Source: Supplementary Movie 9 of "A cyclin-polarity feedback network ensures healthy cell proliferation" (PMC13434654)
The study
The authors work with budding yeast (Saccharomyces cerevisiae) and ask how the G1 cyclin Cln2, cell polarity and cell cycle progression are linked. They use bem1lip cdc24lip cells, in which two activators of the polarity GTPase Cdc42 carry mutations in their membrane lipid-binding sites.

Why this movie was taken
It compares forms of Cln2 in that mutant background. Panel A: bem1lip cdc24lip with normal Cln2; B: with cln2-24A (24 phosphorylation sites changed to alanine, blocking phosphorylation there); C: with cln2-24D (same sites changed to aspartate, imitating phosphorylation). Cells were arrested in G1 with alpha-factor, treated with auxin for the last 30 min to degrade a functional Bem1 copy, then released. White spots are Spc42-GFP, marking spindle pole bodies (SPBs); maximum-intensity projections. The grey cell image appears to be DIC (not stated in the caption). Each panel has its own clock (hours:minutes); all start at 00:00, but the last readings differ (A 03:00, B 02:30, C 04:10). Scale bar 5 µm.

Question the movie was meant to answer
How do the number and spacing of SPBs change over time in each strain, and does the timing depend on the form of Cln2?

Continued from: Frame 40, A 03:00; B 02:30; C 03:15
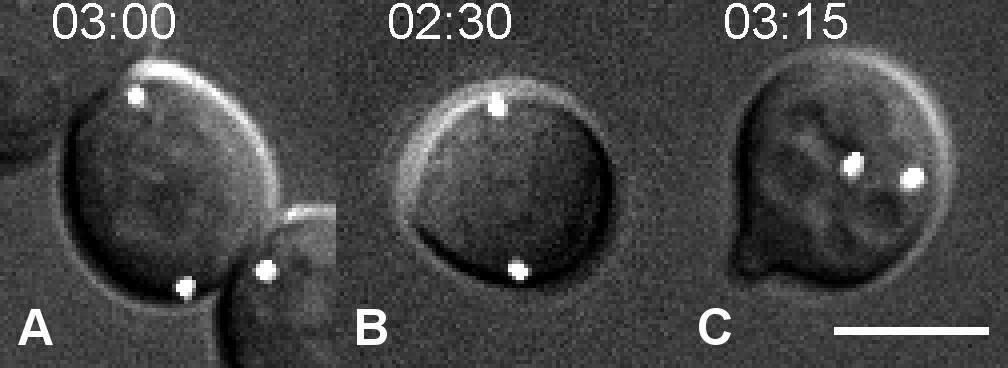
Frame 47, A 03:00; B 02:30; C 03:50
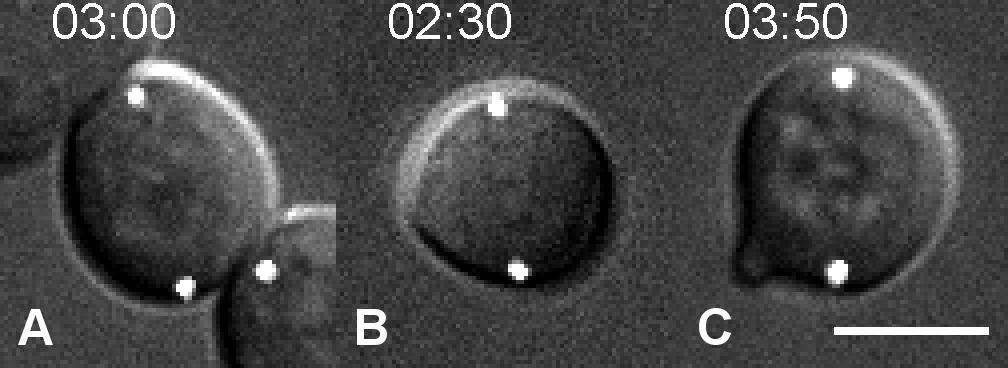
The cln2-24D cell has finally entered anaphase, 205 minutes after its spindle pole bodies parted, against 105 for cln2-24A and 140 for normal Cln2. Its spindle keeps turning before anaphase, with poles about 1.9 to 2.9 µm apart through 03:40. They then spread from 2.7 to 5.2 µm in five minutes and reach about 6.3 µm by 03:50, near opposite sides of the mother. That speed fits sudden cohesin cleavage followed by midzone sliding, rather than a continuation of the earlier slow lengthening. The axis still turns by about 30° during elongation, and no clear bud has formed, so this division also lacks a bud to direct it.

All three forms therefore allow eventual escape, while the order remains consistent with phosphorylation prolonging the delay. In other work, phosphorylated Cln2 is marked for destruction by SCF-Grr1 (PMC3405998), but simple loss of phosphorylation-mimicking Cln2 is unlikely to explain the long wait: in a companion movie of this study, GFP-tagged cln2-24D persists and brightens for 2.5 hours in an unbudded cell, whereas cln2-24A peaks at 40 minutes and fades by about 80. The authors describe cln2-24A as mainly nuclear and cln2-24D as enriched in the cytoplasm, so location may matter. Neither property is visible here, and cell-to-cell variation could also produce this order.

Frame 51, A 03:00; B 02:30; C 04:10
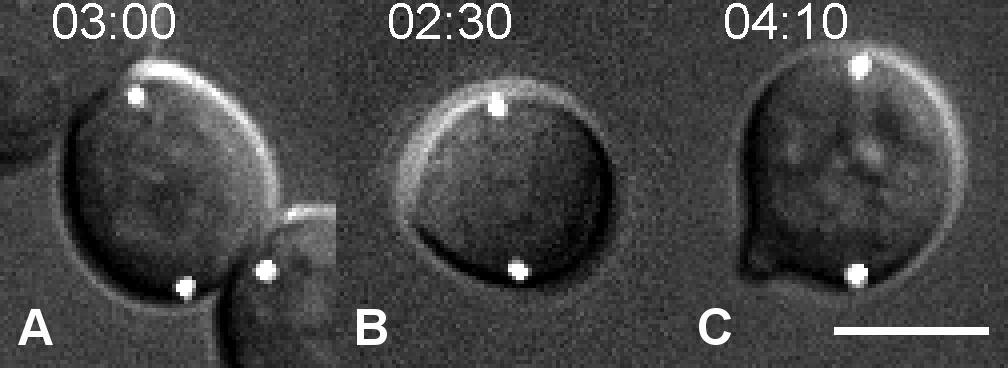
The cln2-24D cell has finished stretching its anaphase spindle inside the unbudded mother. Its poles reach about 6.8 µm apart by 03:55, then hold at 6.7 to 6.8 µm, each near the cortex. The smaller cln2-24A cell stopped at about 5.6 µm, which fits cell size setting the limit, though spindle disassembly after mitotic exit remains possible. The lower pole slides about 1 µm along the cortex between 04:00 and 04:05 and then partly back, probably moved by astral microtubules with no bud neck to anchor them.

Each pole is still a single focus, but only 25 minutes after anaphase onset this says little about the next cycle. The cell is probably becoming binucleate, though nuclei are not labelled.

Across the movie, pole separation shared one clock time, whereas the wait before anaphase differed: 105, 140 and 205 minutes for cln2-24A, normal Cln2 and cln2-24D. This suggests that phosphorylation prolongs the delay, but establishing it needs many cells per strain.

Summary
The spindle pole bodies (SPBs) report nuclear cycle progress: duplicated poles part, form a short spindle, then move far apart in anaphase. Normally Cln-Cdk1 drives Start and, through Cdc42, budding. Here Cdc42 activation is compromised, and no focal cell makes a clear bud.

All three cells show one Spc42-GFP focus through 00:15 and two by 00:20. The poles spread to about 1.4–1.7 µm, and the spindles then keep turning, probably moved by astral microtubules without a bud neck to anchor them. Temporary short readings recover, so tilt explains them better than collapse. This wait is much longer than in a budding wild-type cell of a companion movie, about 50 minutes. A Swe1-dependent block on Clb-Cdk1 could explain it. This movie does not test that, but another unbudded polarity-mutant cell in the companion movie, whose Cdk1 cannot be phosphorylated at the Swe1 site (Y19F), waited only about 45–50 minutes, against about 105 without that change.

Each cell eventually escapes. Sudden elongation shows anaphase by 02:05 with cln2-24A, 02:40 with normal Cln2 and 03:45 with cln2-24D. The poles end 5.4–6.7 µm apart inside the mother, probably making binucleate cells.

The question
The movie answers this partly. SPB number goes from one to two in every cell by 00:20 and never rises further. Spacing stays mostly within 1–3 µm, as at 00:55 and 01:50, then jumps. Pole separation shares one clock time, but the clocks were probably aligned to that event, since cells in the companion movie part their poles at scattered times. The wait from separation to anaphase differs: 105 minutes for cln2-24A, 140 for normal Cln2 and 205 for cln2-24D. At 02:20 only cln2-24A has elongated; at 03:00 cln2-24D is still waiting after normal Cln2 has divided its poles. This suggests that Cln2 phosphorylation prolongs the delay, the direction the authors report in their caption, but one cell per form cannot establish it.

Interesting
First, the cells keep enlarging without budding: their widths grow from roughly 5–6 to about 7 µm. Growth is therefore probably spread around the surface, which fits the wandering Sec3 (exocyst) patches of an unbudded mutant cell in the companion movie. I am fairly sure of the enlargement, but not of any link to escape from the delay. Volume measurements at anaphase onset in many cells, with and without SWE1, would test that link.

Second, peak pole spacing creeps upward before anaphase in all three cells, from about 1.7 µm at an hour to 2.4 µm with cln2-24A, nearly 3 µm with normal Cln2 and 3.1 µm with cln2-24D, where it then levels off. Spindle forces may slowly stretch linked chromatids, or cohesion may weaken. Tilt makes me only moderately sure; three-dimensional pole tracking with a labelled centromere and securin would separate these.

Third, the divided poles remain near the cortex as single foci for up to 25 minutes. The spindle position checkpoint might delay mitotic exit because no pole enters a bud. However, in a companion movie with labelled microtubules, the spindle of one unbudded mutant cell breaks down about 20 minutes after elongation begins, as in its wild-type control, and before that it stays long and even bows. That argues against a long exit delay, and suggests that the cell boundary stops elongation. One cell is thin evidence; labelled tubulin and Cdc14 in these Cln2 strains, with and without BUB2, would test it.

